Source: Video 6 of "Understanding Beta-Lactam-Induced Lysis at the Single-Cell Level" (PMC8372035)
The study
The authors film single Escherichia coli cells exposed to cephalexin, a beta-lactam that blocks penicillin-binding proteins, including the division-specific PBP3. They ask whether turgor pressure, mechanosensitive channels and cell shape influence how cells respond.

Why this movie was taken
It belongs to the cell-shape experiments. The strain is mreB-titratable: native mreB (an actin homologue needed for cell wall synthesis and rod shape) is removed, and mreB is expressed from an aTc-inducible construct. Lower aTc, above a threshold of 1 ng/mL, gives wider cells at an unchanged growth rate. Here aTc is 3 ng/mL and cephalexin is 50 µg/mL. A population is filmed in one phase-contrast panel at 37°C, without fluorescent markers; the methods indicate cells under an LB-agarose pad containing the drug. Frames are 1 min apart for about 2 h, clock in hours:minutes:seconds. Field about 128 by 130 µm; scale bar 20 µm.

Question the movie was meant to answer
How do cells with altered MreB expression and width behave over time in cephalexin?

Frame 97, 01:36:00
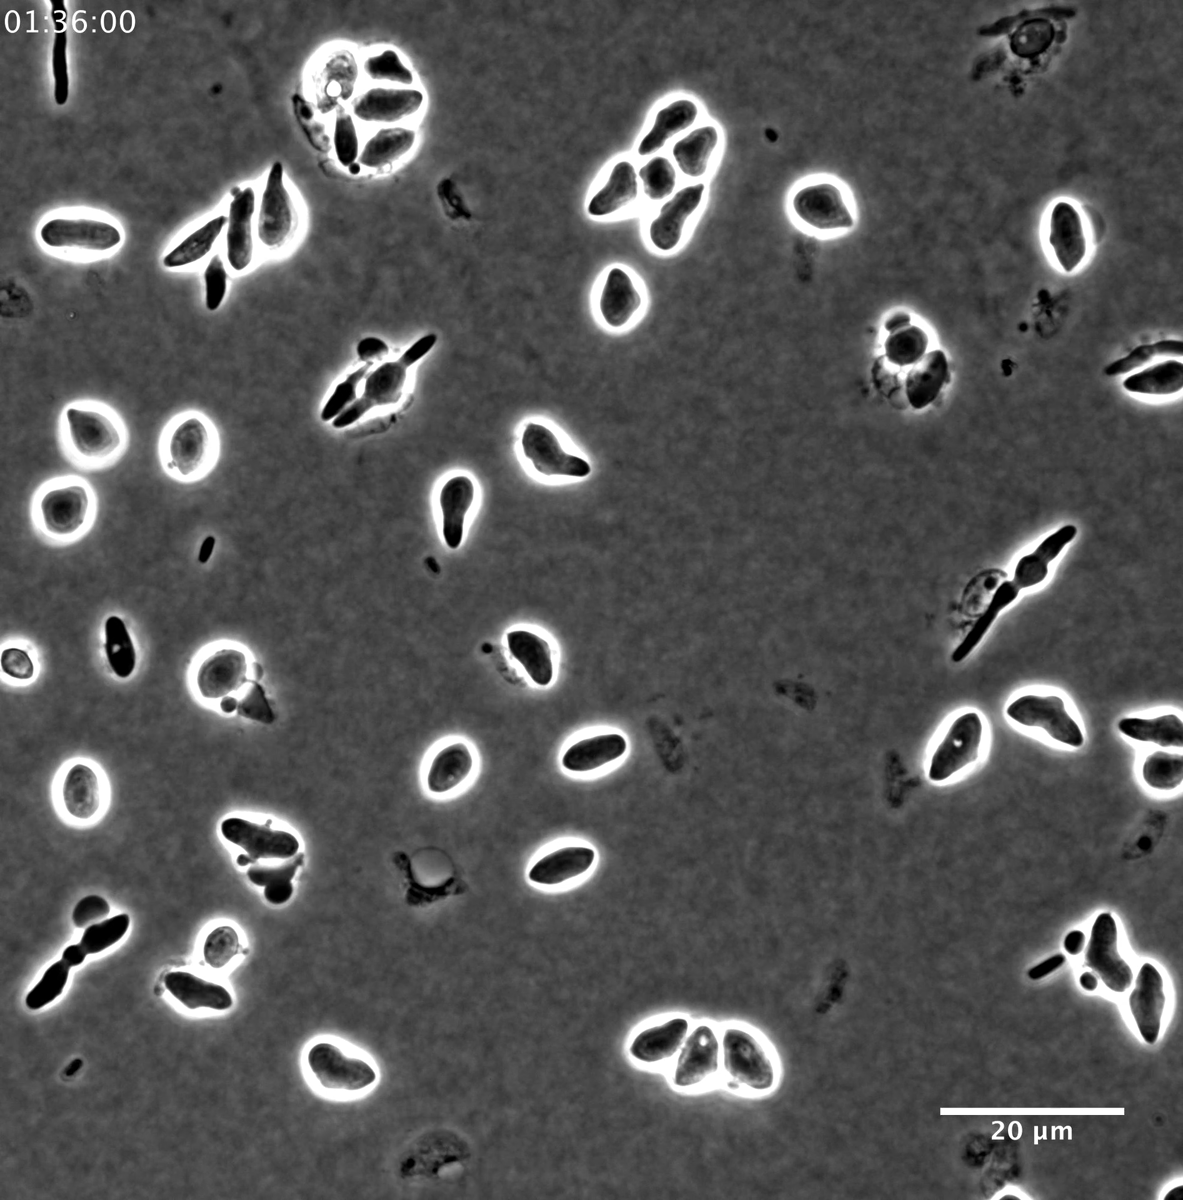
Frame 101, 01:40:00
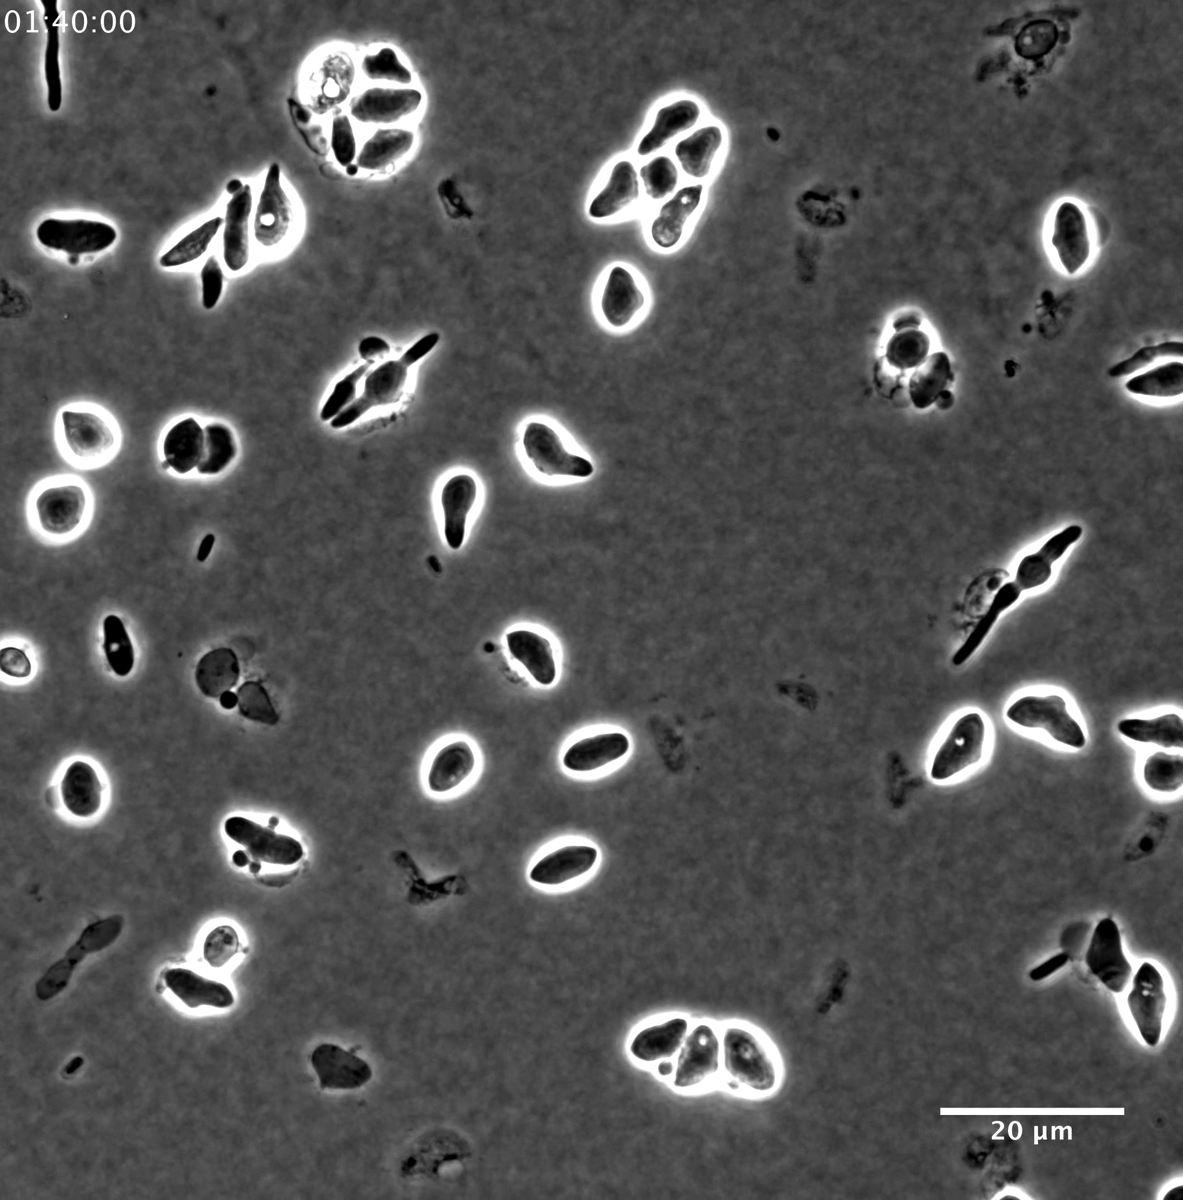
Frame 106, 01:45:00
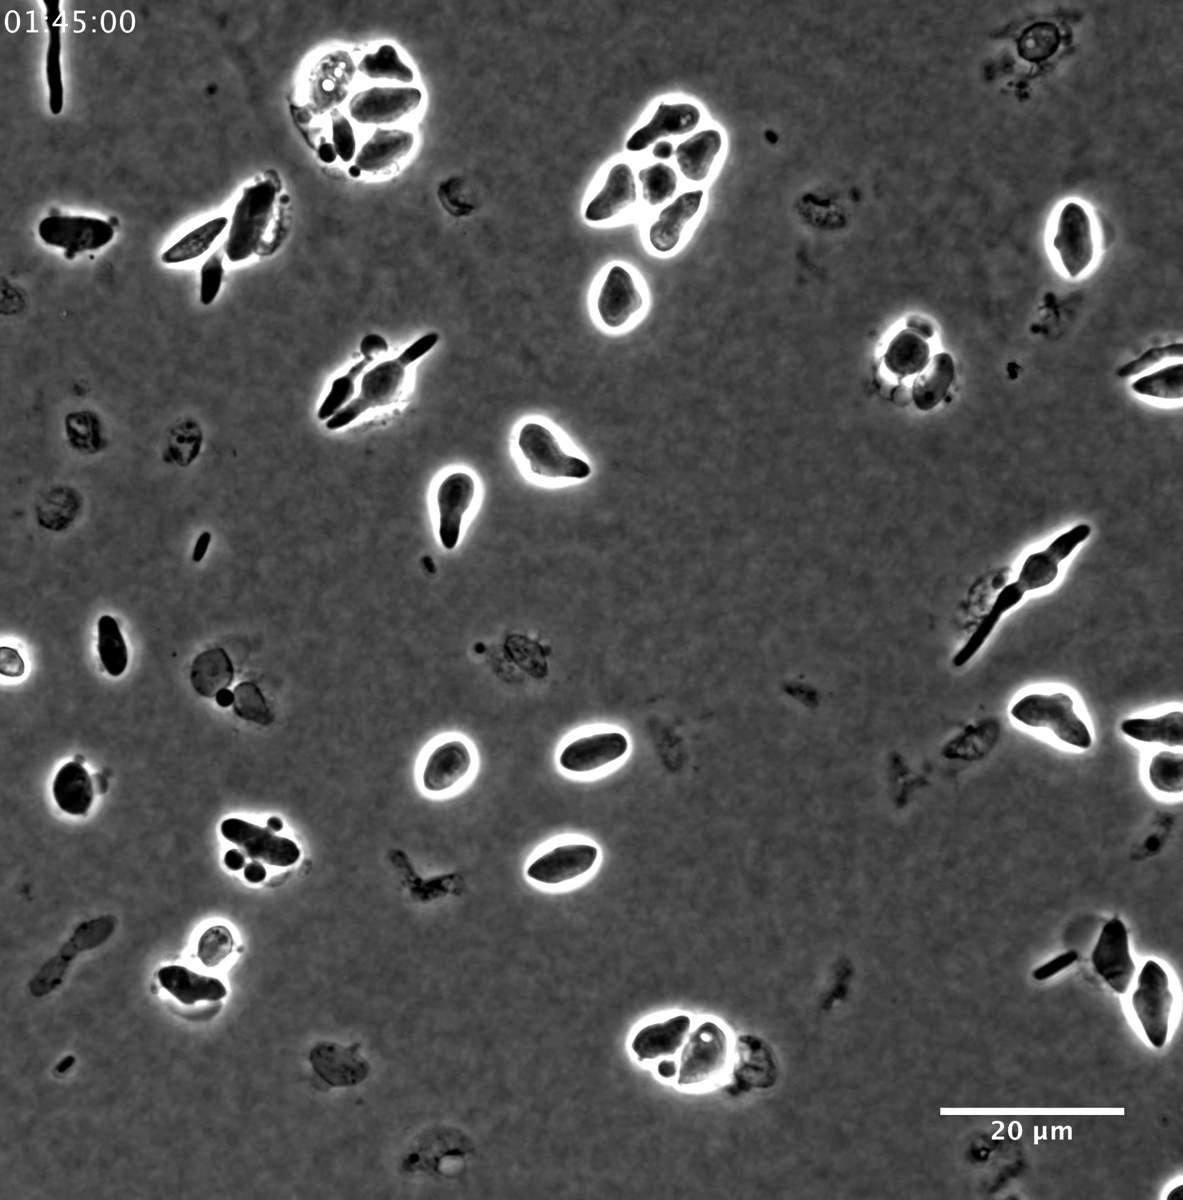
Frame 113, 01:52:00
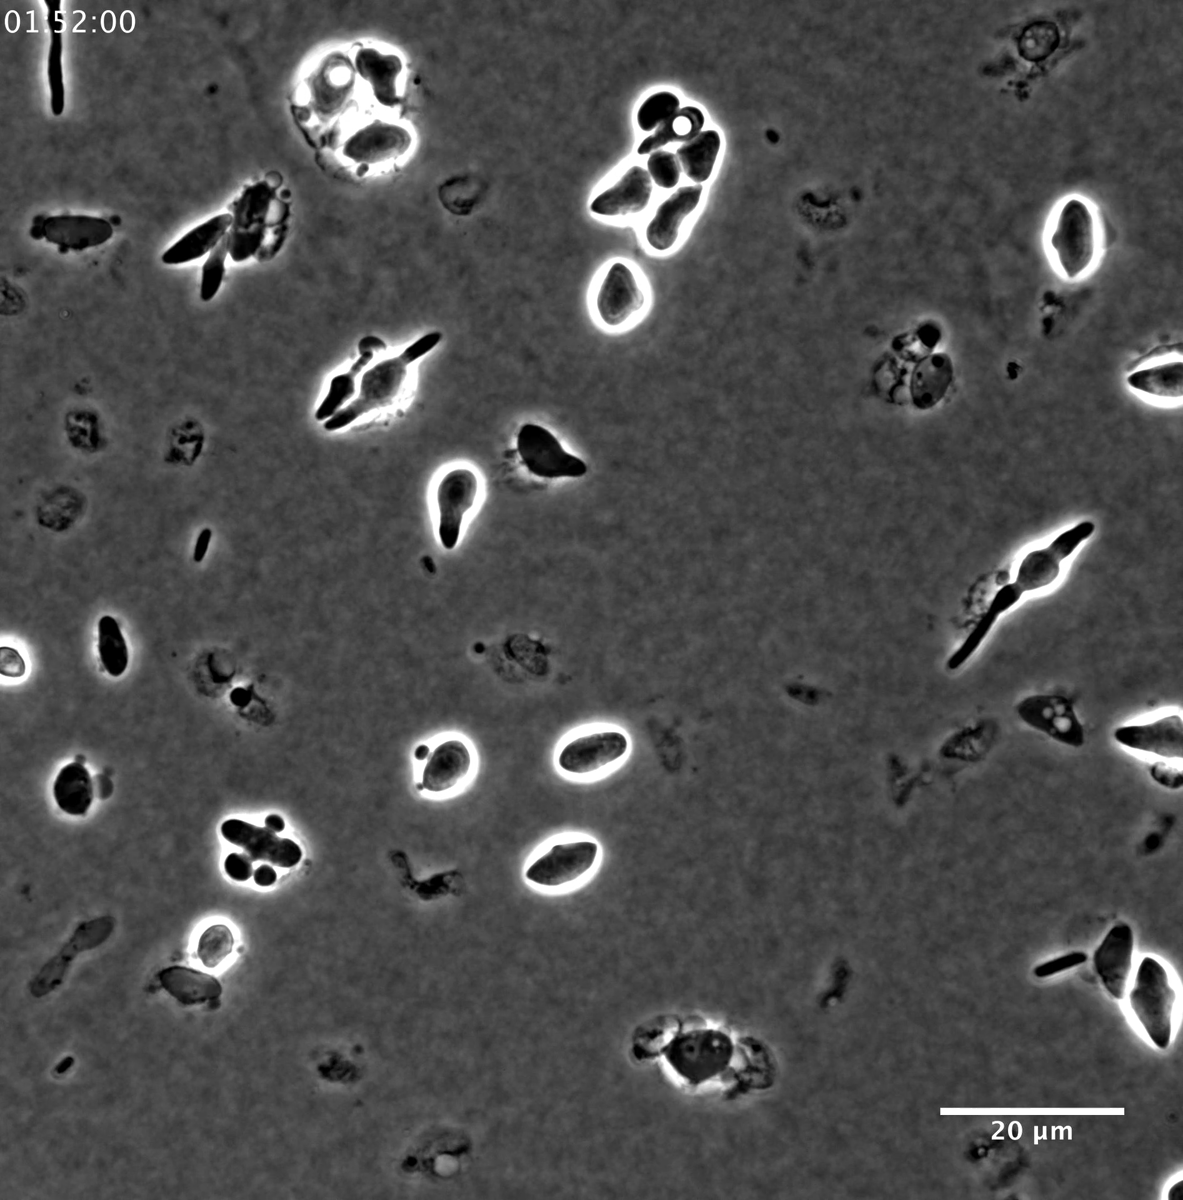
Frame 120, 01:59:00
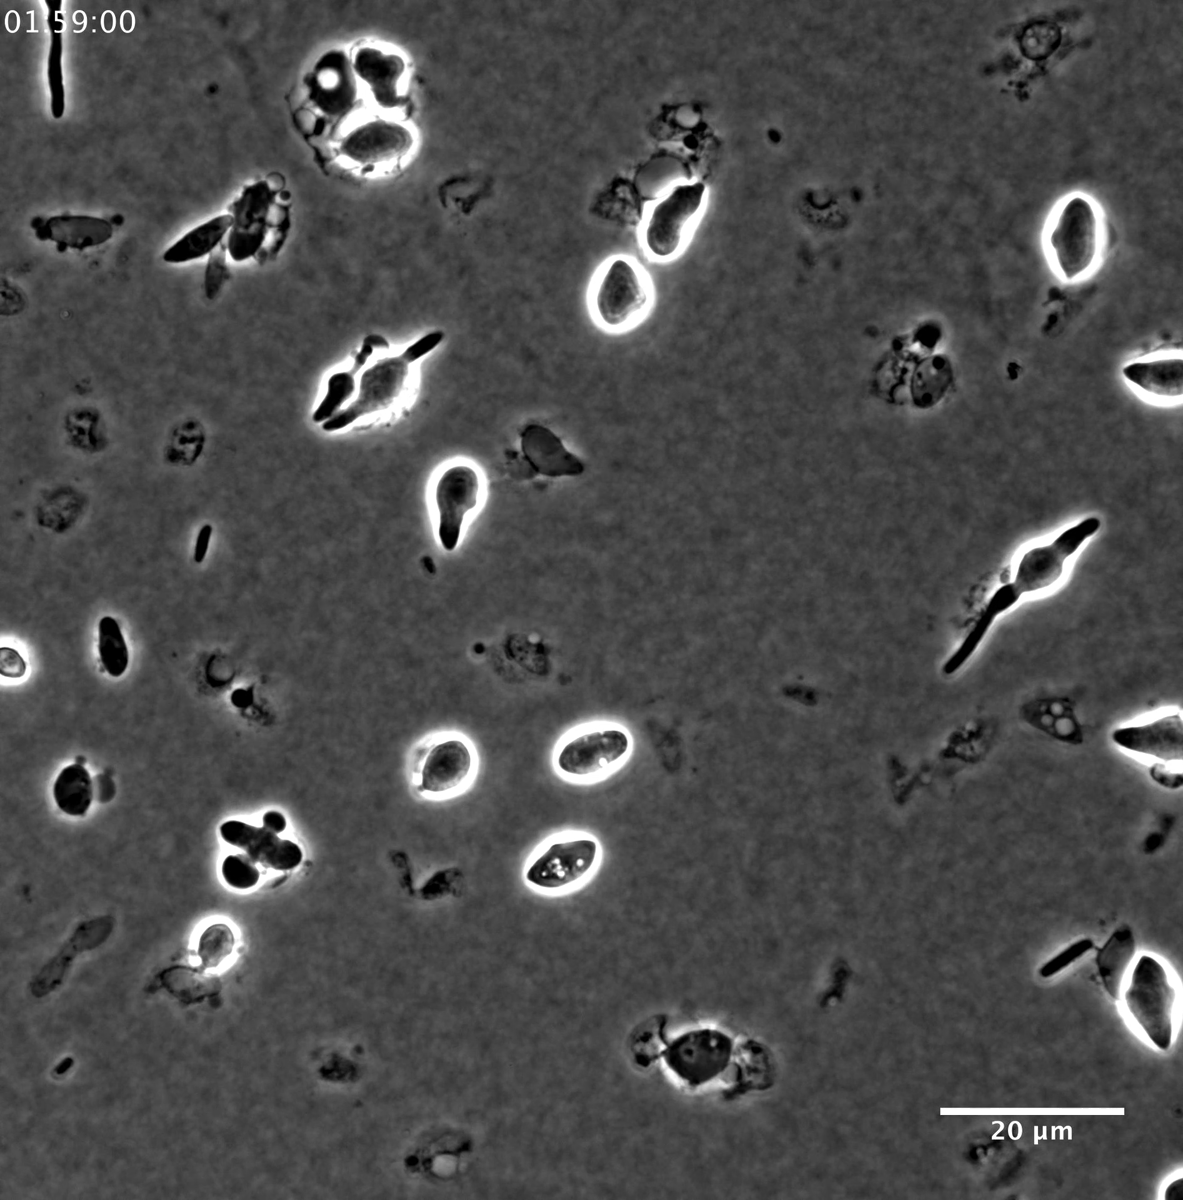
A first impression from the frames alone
One cell slowly turns into a clover of dense, sealed spheres and persists. After its partner is lost, this cell shows small round blebs on both flanks at frames 99–101. From frame 103 to 120 several dark lobes, each about 2–3 µm across, surround a dark body, and the whole group stays sharp and dark for over 15 min. Most blebs elsewhere swell into one pale sphere and empty, or vanish within minutes. Here several outlets appear near-symmetrically and keep their contents. My inference is a stepwise escape of cytoplasm through several wall gaps into resealed membrane spheres, resembling spheroplast or L-form-like conversion. That is surprising because LB-agarose has no obvious osmotic protectant. The notes do not describe this fate.

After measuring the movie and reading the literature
One drug-treated bacterium bulges at three places
In one antibiotic-treated E. coli cell, three membrane-like bulges grow slowly side by side; one appears to separate, stops growing and disappears, while the other two keep enlarging until filming ends, so this looks like ordinary multi-site bulging rather than a set of sealed, stable spheres.

First, what could not be tested: no membrane, wall or cytoplasm label exists for this movie, and it stops while the cell still stands. So 'sealed', 'wall-free' and 'L-form-like' are untested, and my reading of the lobes as membrane bulges is inferred from shape and growth. All of this concerns one cell.

A wide, MreB-low E. coli cell in cephalexin does develop a clover shape, with dark round lobes distinct from its partner's remains. The first blebs appear at frames 92-94, before the partner lyses between frames 98 and 99. Two lobes enlarge to the last frame, reaching 3.26 and 2.0 µm. The third stops growing at frames 107-108, shrinks slightly, pales, and is gone at frame 114. Its link to the body brightens at frame 107, suggesting that the lobe which sealed off was the one that did not last.

Several measurements cut against a tidy account. The link of the largest lobe was also bright before frame 110, so the neck test is only suggestive. Body area rose rather than fell, so transfer of contents is not shown. The neighbour gained 77 px in the minute of loss, more than no fusion predicts and less than full fusion. Grey values are clipped.

The elements are not peculiar to this cell. Among 8 hand-picked sites in the movie, 6 carry at least two lobes, although in two of these the blebs come as or after the body changes contrast. Dark bulges lasting about 13-22 min occur in 3 of 3 other population movies in plain LB, so persistence without osmotic protectant is no surprise. The three-lobed clover itself was seen in none of them, where crowding blocks the test.

The source covers the class. Its Methods call multiple bulges rare and score only the first to lyse. Fig S5B shows detachment without sorbitol. Fig S8D's lifetimes average 3.0 min but reach nearly 30, so at least 26 min is a tail value. E. coli L-form conversion in PMC7991099 used hypertonic medium and showed division; 0 of 3 lobes divides here.

I conclude: ordinary bulging at three sites with one probable pinch-off (about 80%); L-form-like conversion about 6%. What remains is small: a bulge was lost with the body still intact at 2 of 8 sites, one of them open to fusion and both followed for only minutes.

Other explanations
1) Sealed spheroplast or L-form-like conversion (first reader): about 6%. For: lobes round, dark, last to the end in LB; the neck test cannot prove A and T open. Against: A and T still grow beside the body; B, the one lobe that seems to have separated, was lost about 7 min later; 0 of 3 lobes divides in the film. A wall label or longer film would decide. 
2) Outer-membrane or periplasmic blebs rather than cytoplasm-filled bulges: about 11%. For: thin necks and small pale blebs at first; body area does not fall as lobes grow. Against: lobes become as dark as the body; clipping and halo prevent proof. 
3) Partner debris or overlap: under 2%. Blebs precede partner lysis; ghost separate. 
4) Focus, compression or spliced frames: under 1%. Smooth growth over more than 20 frames; the duplicate-frame check flagged nothing. 
5) Lobes from two touching cells: under 2%. One body is followed from frame 1.

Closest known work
Nearest, opened: PMC8372035 (the source). Same strain, drug and movie; states that multi-bulge cells occur rarely and shows bulge detachment under flow (wild type). What is left as new: a minute-by-minute record of three bulges on one cell with different fates, on a pad without flow; n = 1.
PMC7991099 (opened, passages): E. coli to L-form conversion by wall inhibitors in hypertonic sucrose-Mg medium, anaerobic conditions, with growth and division. Differs: no division or regrowth here.
PMC12081710 (opened, passages): saccharin-treated E. coli form membrane bulges that grow, then lyse; A. baumannii also shows bulges. Different agent; no per-bulge fate in the passages read.
Titles and abstracts only, not opened: PMC6463199 (giant protoplasts regenerate), PMC8853513 (spheroplasts held by outer membrane), PMC9111525, PMC6650389. Yao 2012 and Wong & Amir 2019 are cited by the source as the base description of bulging; not opened.

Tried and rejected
Full fusion of B into A by sphere volume: predicted about 600 px, saw 517; no fusion predicted 467; neither fits. Phase darkness as a measure of retained cytoplasm: dropped, clipped. Neck test: suggestive only, because A's own neck was 104-141 before f110. Body shrinkage as a sign of transfer: not found; area rose. Partner debris: rejected. Uniqueness of a long-lived dark lobe: rejected; a sphere by pair E is dark from f99 to f120 beside emptied cells (separately segmented only at f102-108, 249-269 px), and Videos 1, 4 and 5 hold dark spheres for about 13-22 min. Counting bulges per cell in wild type: not possible because of crowding. The last requested read (PMC6650389) was not returned; no calls remain, so no missing test could be run for this revision.

